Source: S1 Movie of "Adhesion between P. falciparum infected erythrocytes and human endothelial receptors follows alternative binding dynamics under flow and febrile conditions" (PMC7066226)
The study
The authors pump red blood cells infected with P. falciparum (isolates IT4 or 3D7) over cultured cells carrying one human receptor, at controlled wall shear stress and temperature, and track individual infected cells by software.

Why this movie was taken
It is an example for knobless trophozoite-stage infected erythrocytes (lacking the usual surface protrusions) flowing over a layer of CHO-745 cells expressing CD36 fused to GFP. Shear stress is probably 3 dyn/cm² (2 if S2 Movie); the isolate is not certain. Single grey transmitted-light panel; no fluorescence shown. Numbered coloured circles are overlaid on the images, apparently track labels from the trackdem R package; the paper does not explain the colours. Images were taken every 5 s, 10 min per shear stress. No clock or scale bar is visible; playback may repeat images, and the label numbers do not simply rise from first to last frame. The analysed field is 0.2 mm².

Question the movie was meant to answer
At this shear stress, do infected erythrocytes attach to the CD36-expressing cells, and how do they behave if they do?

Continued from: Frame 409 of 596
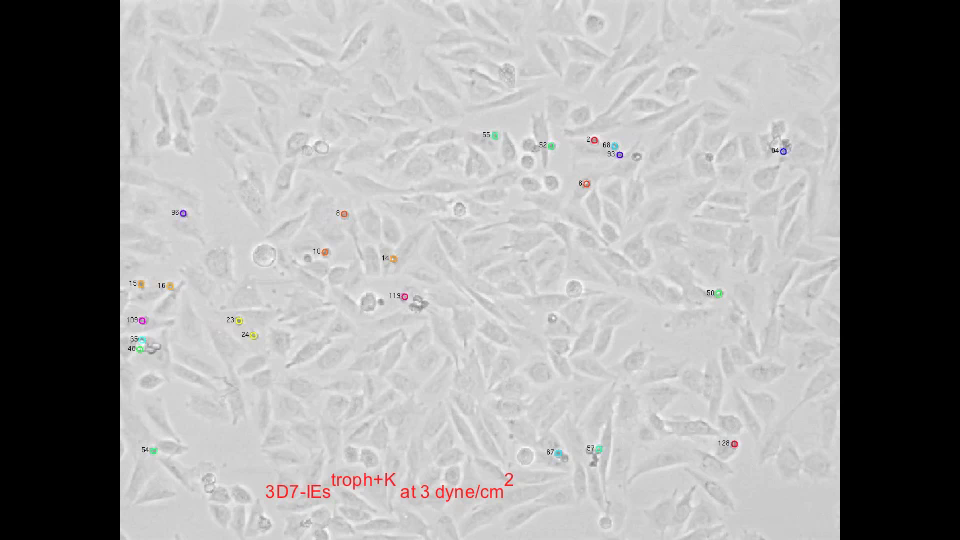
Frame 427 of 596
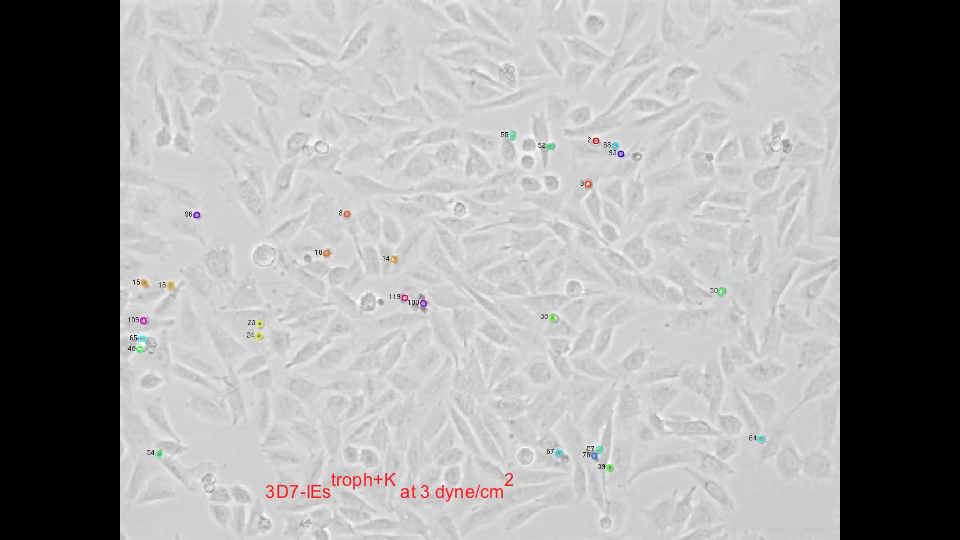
Infected erythrocytes keep rolling in bursts, and two now share a stretch of surface at different paces. Cell 23 gains about 16 µm and draws level with 24, which moves only about 4 µm. They travel roughly one red-cell diameter apart, so crowding is unlikely to be holding 24. Because the surface there let 23 through, a shared CD36-rich patch explains less; narrow local differences or differences in each cell's PfEMP1 bonding fit better.

Cell 55 jumps about 9 µm midway, then slows near rounded CHO cells. Cell 128, relabelled 64, lurches late, while 96 rolls more evenly for about 10 µm and 2, 8 and 93 barely move.

At the thin spindle cell, a dark body leaves the front of the line as 39 appears just beyond, then stays put. This is probably the same erythrocyte passing the obstacle and rebinding, which supports obstruction. Marks 38 and 100 cover bodies already held, so neither shows a new capture.

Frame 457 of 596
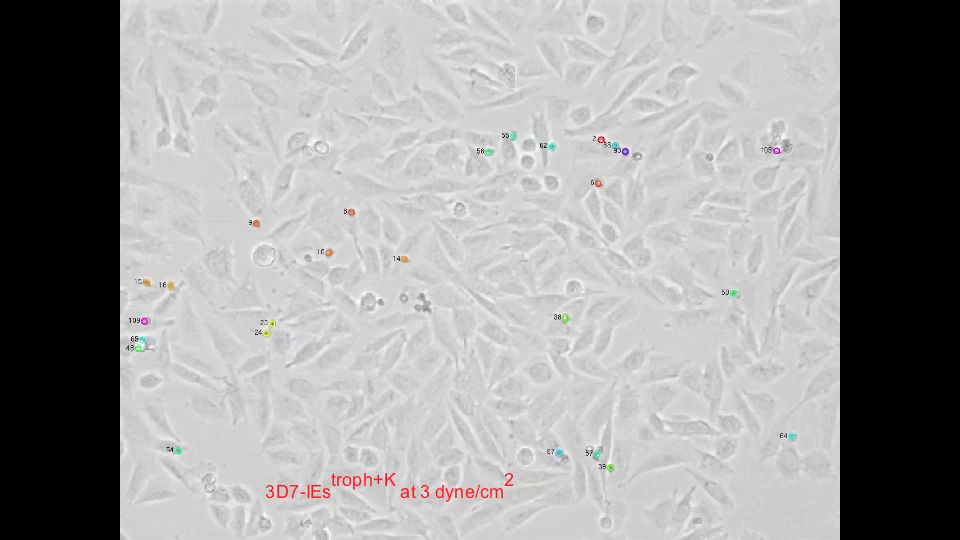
Infected erythrocytes are still rolling in independent bursts, and one shows how a tether can give way without the cell being lost. Cell 96 creeps about 6 µm, then vanishes as mark 9 appears roughly 25 µm downstream and rolls on another 10 µm or so. This is probably the same cell, slipping as too few PfEMP1–CD36 bonds held and then rebinding, although a new arrival is possible.

Cell 64 covers about 23 µm in two lurches with a long hold between; 54 creeps and lurches late. Cell 14, nearly still before, and 38 speed up midway. Several cells jump together at the end, so a brief flow fluctuation could contribute, but 24 stays put as adjacent 23 pulls ahead.

Cell 56 appears just upstream of rounded CHO cells and barely moves, probably a new capture outside their lee. Nearby, 55 stays stalled. The erythrocyte cluster persists after losing its marks, so it has not detached.

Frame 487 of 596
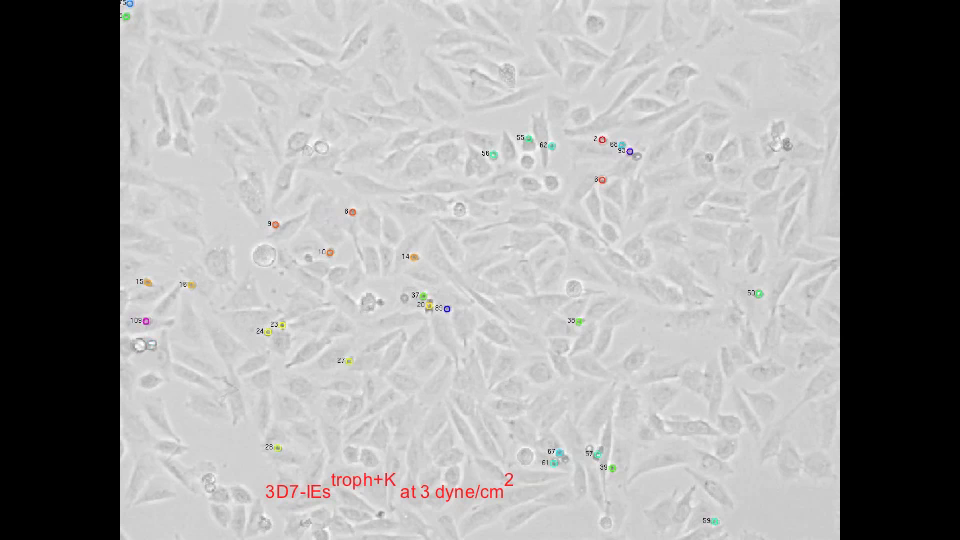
Infected erythrocytes keep rolling in independent bursts, and losing most of a cell's grip need not return it to the stream. Cell 54 creeps forward, then vanishes as mark 28 appears about 50 µm ahead on nearly the same line and slows. This is probably one cell slipping and being re-caught by PfEMP1–CD36 bonds, although a new arrival is possible. Cell 64 also vanishes, and at the same moment an unmarked dark body appears about 30 µm ahead at the field's downstream edge, lingers briefly and is gone; 64 probably slipped, held again and then left the field.

The erythrocyte cluster appears to shed a member: 89 emerges about 14 µm beyond its front and then creeps about 6 µm, so contact was only a temporary hold. Marks 37 and 20 cover cells already clustered. Conversely, newcomer 61 advances behind 67 and stops against that group, consistent with crowding.

Cells 9 and 16 roll about 15 µm fairly steadily, 50 covers about 18 µm early and stalls, and 55 restarts later; 8, 10 and 24 barely move. Timing this staggered is hard to explain by flow alone. Cell 59 and two upstream-edge cells also arrive and creep.

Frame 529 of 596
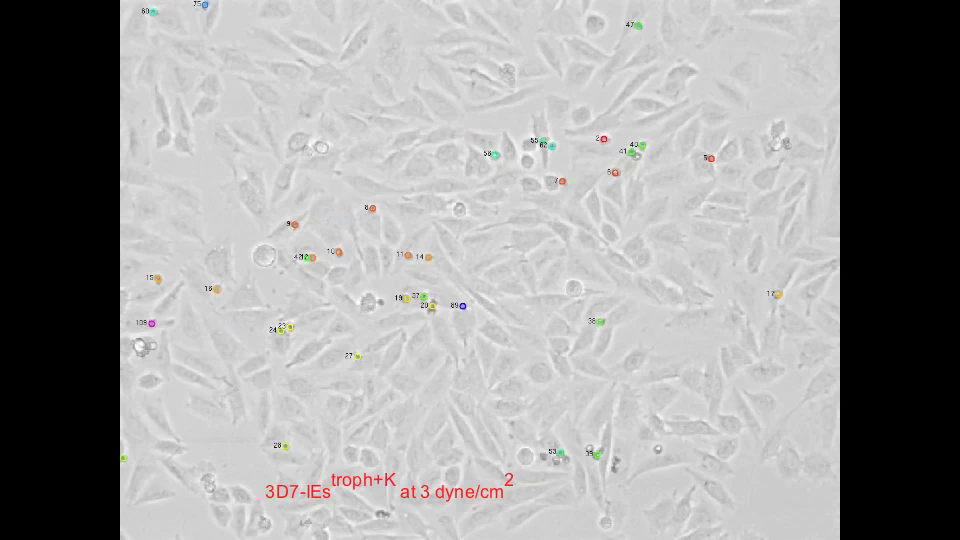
One infected erythrocyte slips free of the line held at the thin spindle cell. Midway, a dark body leaves the line, slides past the spindle cell's edge over a few images and stops against cell 39, which never moved. The rest of the line stays, so the obstacle, cell contact or their own PfEMP1–CD36 bonds still hold it. Mark 39 jumps upstream onto a remaining body, so this is a label swap. A round body that appears farther downstream at the same time may be another released cell or an arrival.

In the lee of the nearby rounded CHO cell, another dark cell appears and joins the group at 67 and 61, now marked 53, so that cluster is still recruiting. By contrast, 59, rolling near a bare gap, vanishes and leaves no body, probably a true detachment.

Elsewhere rolling stays staggered. Cell 16 jumps midway, then holds; 8 waits before gaining about 15 µm late; 50, relabelled 17, also restarts late. Cell 75 rolls about 50 µm, then slows, while recaptured 28 creeps only 6 µm. Cell 89 moves on again, and 24 gains on 23. Marks 5, 19 and 42 cover bodies already present.

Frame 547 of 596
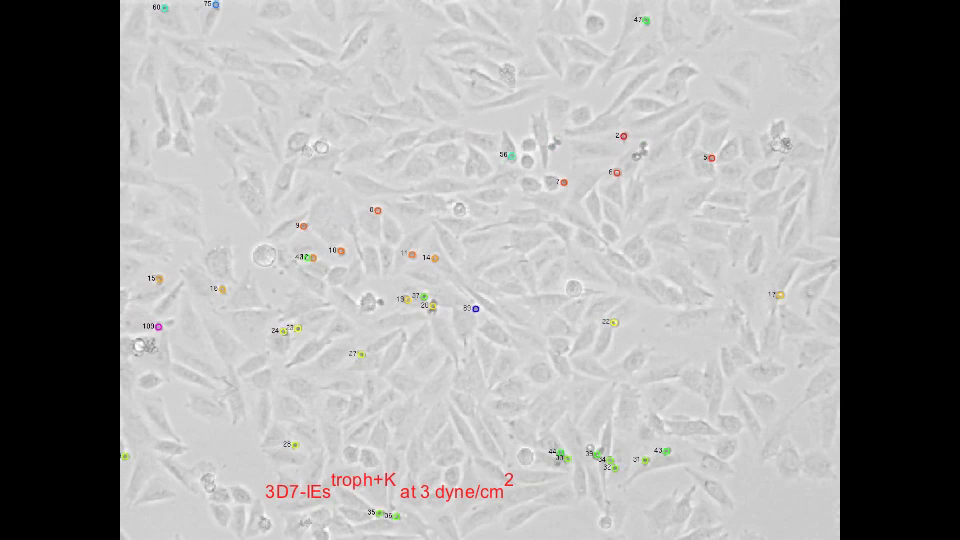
The infected erythrocyte that slipped past the thin spindle cell now parts from the cell it touched, each held by its own bonds. Cell 31 pulls ahead early in the interval and rolls about 14 µm, faster toward the end, while 32, the cell that was already there, stays. Contact between erythrocytes therefore held them together only briefly. A further cell, 34, appears just past the spindle cell at the very end, either newly arrived or slipped from upstream, though the line still holds its bodies. The round body farther downstream, now 43, creeps only about 6 µm, so it is bound.

Elsewhere, 56, almost fixed since its capture, holds at first, then advances about 12 µm toward the rounded CHO cells. Cell 2 gains about 14 µm, mostly in one early lurch, and 38 (now 22) lurches at the same step. A small flow fluctuation is possible, but 56 stays still then, so differences in PfEMP1–CD36 bonding remain the better explanation. Cell 89 rolls steadily for about 9 µm.

No clear detachment occurs: bodies remain where 55, 62, 40 and 41 lose marks, and 35 and 36 mark material already there.

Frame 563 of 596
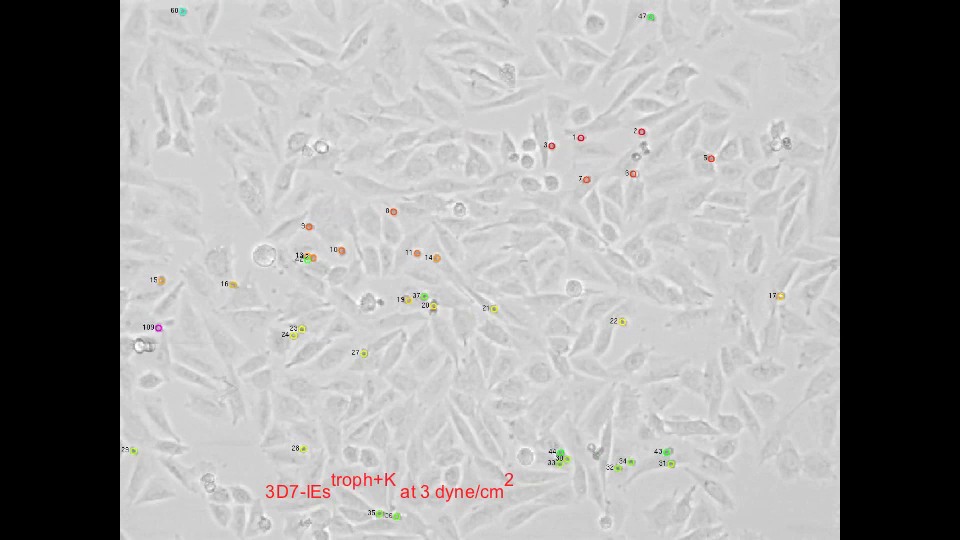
Infected erythrocytes are still leaving shelters and neighbours without being lost, as expected if PfEMP1–CD36 bonds keep re-forming wherever a cell rolls. Early on, a small dark clump beside the rounded CHO cells splits: cell 1 emerges ahead and creeps on, about 18 µm in all, while 3 stays. Cell 7 holds in the lee of a rounded CHO cell, then jumps clear, gaining about 17 µm. Cell 6 lurches at the same step, as do nearly half of the marked cells to some degree, so a brief rise in flow probably contributes. The rest stay still at that step, 2 made its main jump earlier and 89 (now 21) moves mainly afterwards, so each cell's own bonding still matters.

Beyond the thin spindle cell, newcomer 34 lurches early and 31 rolls about 19 µm, drawing level with the now stationary 43. Meanwhile 32 barely moves, so these cells continue to spread out. Cell 24 closes further on 23.

Bodies remain where 56, stalled against the rounded CHO cells, and 39 lose marks. Cell 75 vanishes near the field margin; detachment or exit cannot be told apart.

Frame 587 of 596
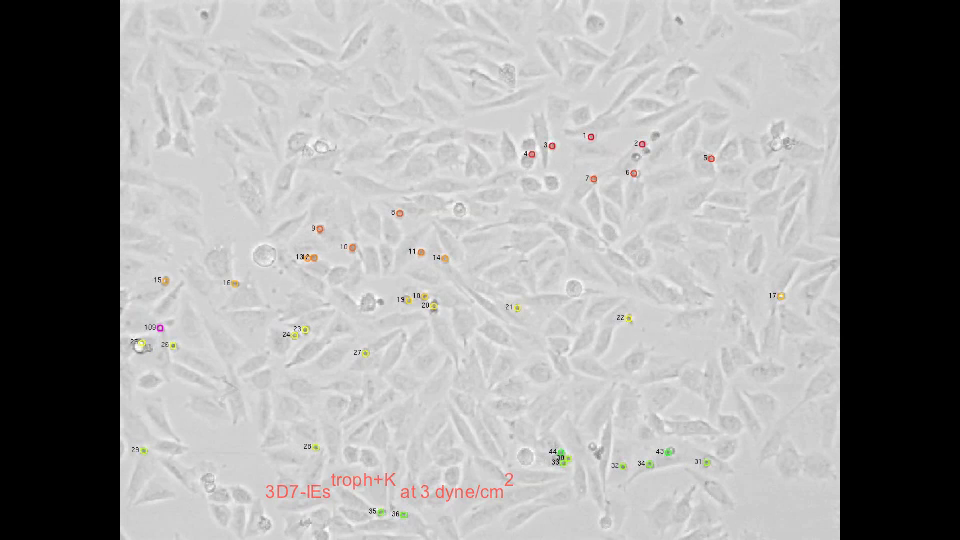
Infected erythrocytes are still bound and rolling in bursts as the movie nears its end. Beyond the thin spindle cell, 31 covers about 26 µm and leaves 43 standing still; 34 follows for about 13 µm while 32 lags, so these cells are strung out under their own bonds. Cells 10, 21, 28 and 31 step forward together early on, so a small flow fluctuation may contribute. Cells 1, 23 and 24 hold at that moment, however, so differences in PfEMP1–CD36 bond number probably decide which cells yield.

Near the upper margin, 60 and 47 lurch and lose their marks, but dark bodies remain roughly 15–20 µm from their starting points, so they slipped and held. Mark 2 jumps onto the adjacent clump, while the original cell probably sits unmarked just ahead.

Cell 26 appears beside the upstream rounded clump and stays, either a new capture or a cell shed from it. A body already present, now 4, moves between rounded CHO cells. Mark 25 may not be an erythrocyte.

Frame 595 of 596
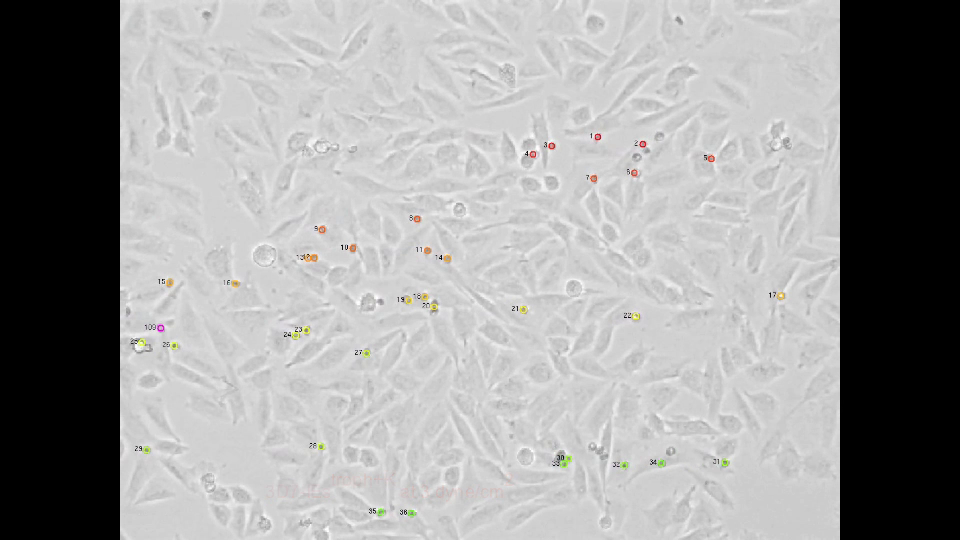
The recording ends with most infected erythrocytes still bound at 3 dyn/cm² and rolling at individual paces, as expected if PfEMP1–CD36 bonds turn over separately under each cell. Cell 8 rolls about 13 µm, faster early than late. Cell 31, beyond the spindle cell, gains a similar distance but mostly in one jump, with 34 following for about 8 µm. Cells 11 and 36 step forward with 31, so a small flow fluctuation may contribute, but 21 moves mainly before that and 10, 23, 24 and 27 hold almost still. Local bond number probably decides which cells yield.

Bodies remain where 43 and 44 lose marks, so neither detaches. A small body appears just downstream of a rounded clump that already carried another, and an unmarked dark cell edges in at the upstream margin, so material is still arriving.

For the movie's question, infected erythrocytes do attach to the CD36-expressing layer, mostly rolling in bursts, stalling for long periods and sometimes apparently being recaptured. Without a receptor-free control here, CD36 dependence remains an inference.

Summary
Infected erythrocytes are carried by flow over CHO cells displaying human CD36, which PfEMP1 on the red-cell surface probably grips. Rolling is inferred from slow translation along the surface; spin is not resolved, and trophozoite-stage cells flip instead in other work on CD36-bearing endothelium (PMC6269544). The file holds 199 distinct images, each shown about three times, so at the stated 5 s interval one frame is about 1.7 s and the movie about 16.5 minutes. If it were 10 minutes, speeds would be about 1.7 times higher.

Seven tracks were marked at the start. Early captures such as 106 and 122 crept at about 0.3–0.6 µm/s (frames 13–21). By about 6 minutes (frame 221) cells had gathered on open CHO surface, beside rounded CHO cells and in a line behind a thin spindle cell. About 36 marks were present near the end, some on cells that had rolled in from upstream.

Each cell advanced in bursts: most tracked 5 s steps were under 1 µm and about 3% were 4 µm or more. Cell 8 moved only about 10 µm between frames 221 and 487, then over 40 µm by frame 595. Some cells apparently slipped and were recaptured (frames 457–487). Around frame 520 one cell slipped past the spindle cell, while most of the line stayed to the end. Few losses were convincing (an unmarked cell near frame 24, 102, 59); vanishing labels usually left a body behind.

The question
Infected erythrocytes do attach at the labelled 3 dyn/cm², and most then move slowly and unevenly, stall for long periods and rarely detach. The movie answers attachment and behaviour clearly for these cells: frames 221, 361, 487 and 595 show the same cells, such as 10, 23 and 24, advancing slowly while staying on the surface.

It does not answer the question for knobless cells. The on-screen title reads 3D7 "troph+K", while two companion movies read "troph-K", so these cells are very probably knobby. In the companion "troph-K" movie at the same 3 dyn/cm², marks were fewer at the start and tracks drifted faster (median about 0.3 against 0.06 µm/s here), as if cells without knobs hold less firmly; this is one field each, with few knobless tracks. Without receptor-free CHO cells or CD36 blockade, CD36 dependence is inferred. Label swaps and unmarked bodies also make label counts unreliable for measuring adhesion or detachment.

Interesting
1. Neighbours under the same flow mostly start and stall at different times; 23 overtook 24 while about one red-cell diameter away. Timing is not fully independent: steps coincide more often than in time-shuffled tracks, and at the most shared moments (near frames 343, 553 and 592) roughly a third to over half of the marked cells advance while the rest hold. Brief flow changes may trigger steps, with local CD36 density or each cell's PfEMP1 display deciding who yields. The mixed timing is fairly certain, its cause is not. Record pump pressure, map CD36-GFP beneath each track, and compare successive cells crossing the same spot.

2. Surface relief seems to collect cells: they gather beside rounded CHO cells and queue behind the spindle cell, and some later leave. Sheltered flow or crowding may assist the bonds. I am moderately sure; sticky patches could look similar. Compare flat CD36-coated surfaces with matched bumps, with and without CD36-blocking antibody, and measure local flow with beads.

3. Some cells vanish as a mark or body appears 25–50 µm downstream on nearly the same line (82→68, 96→9, 54→28, and 64 at the field edge). Partial release and recapture could keep sequestered cells near the wall. Confidence is low to moderate, because 5 s sampling cannot exclude new arrivals. Film at 50–100 frames per second with sparse, individually labelled cells.

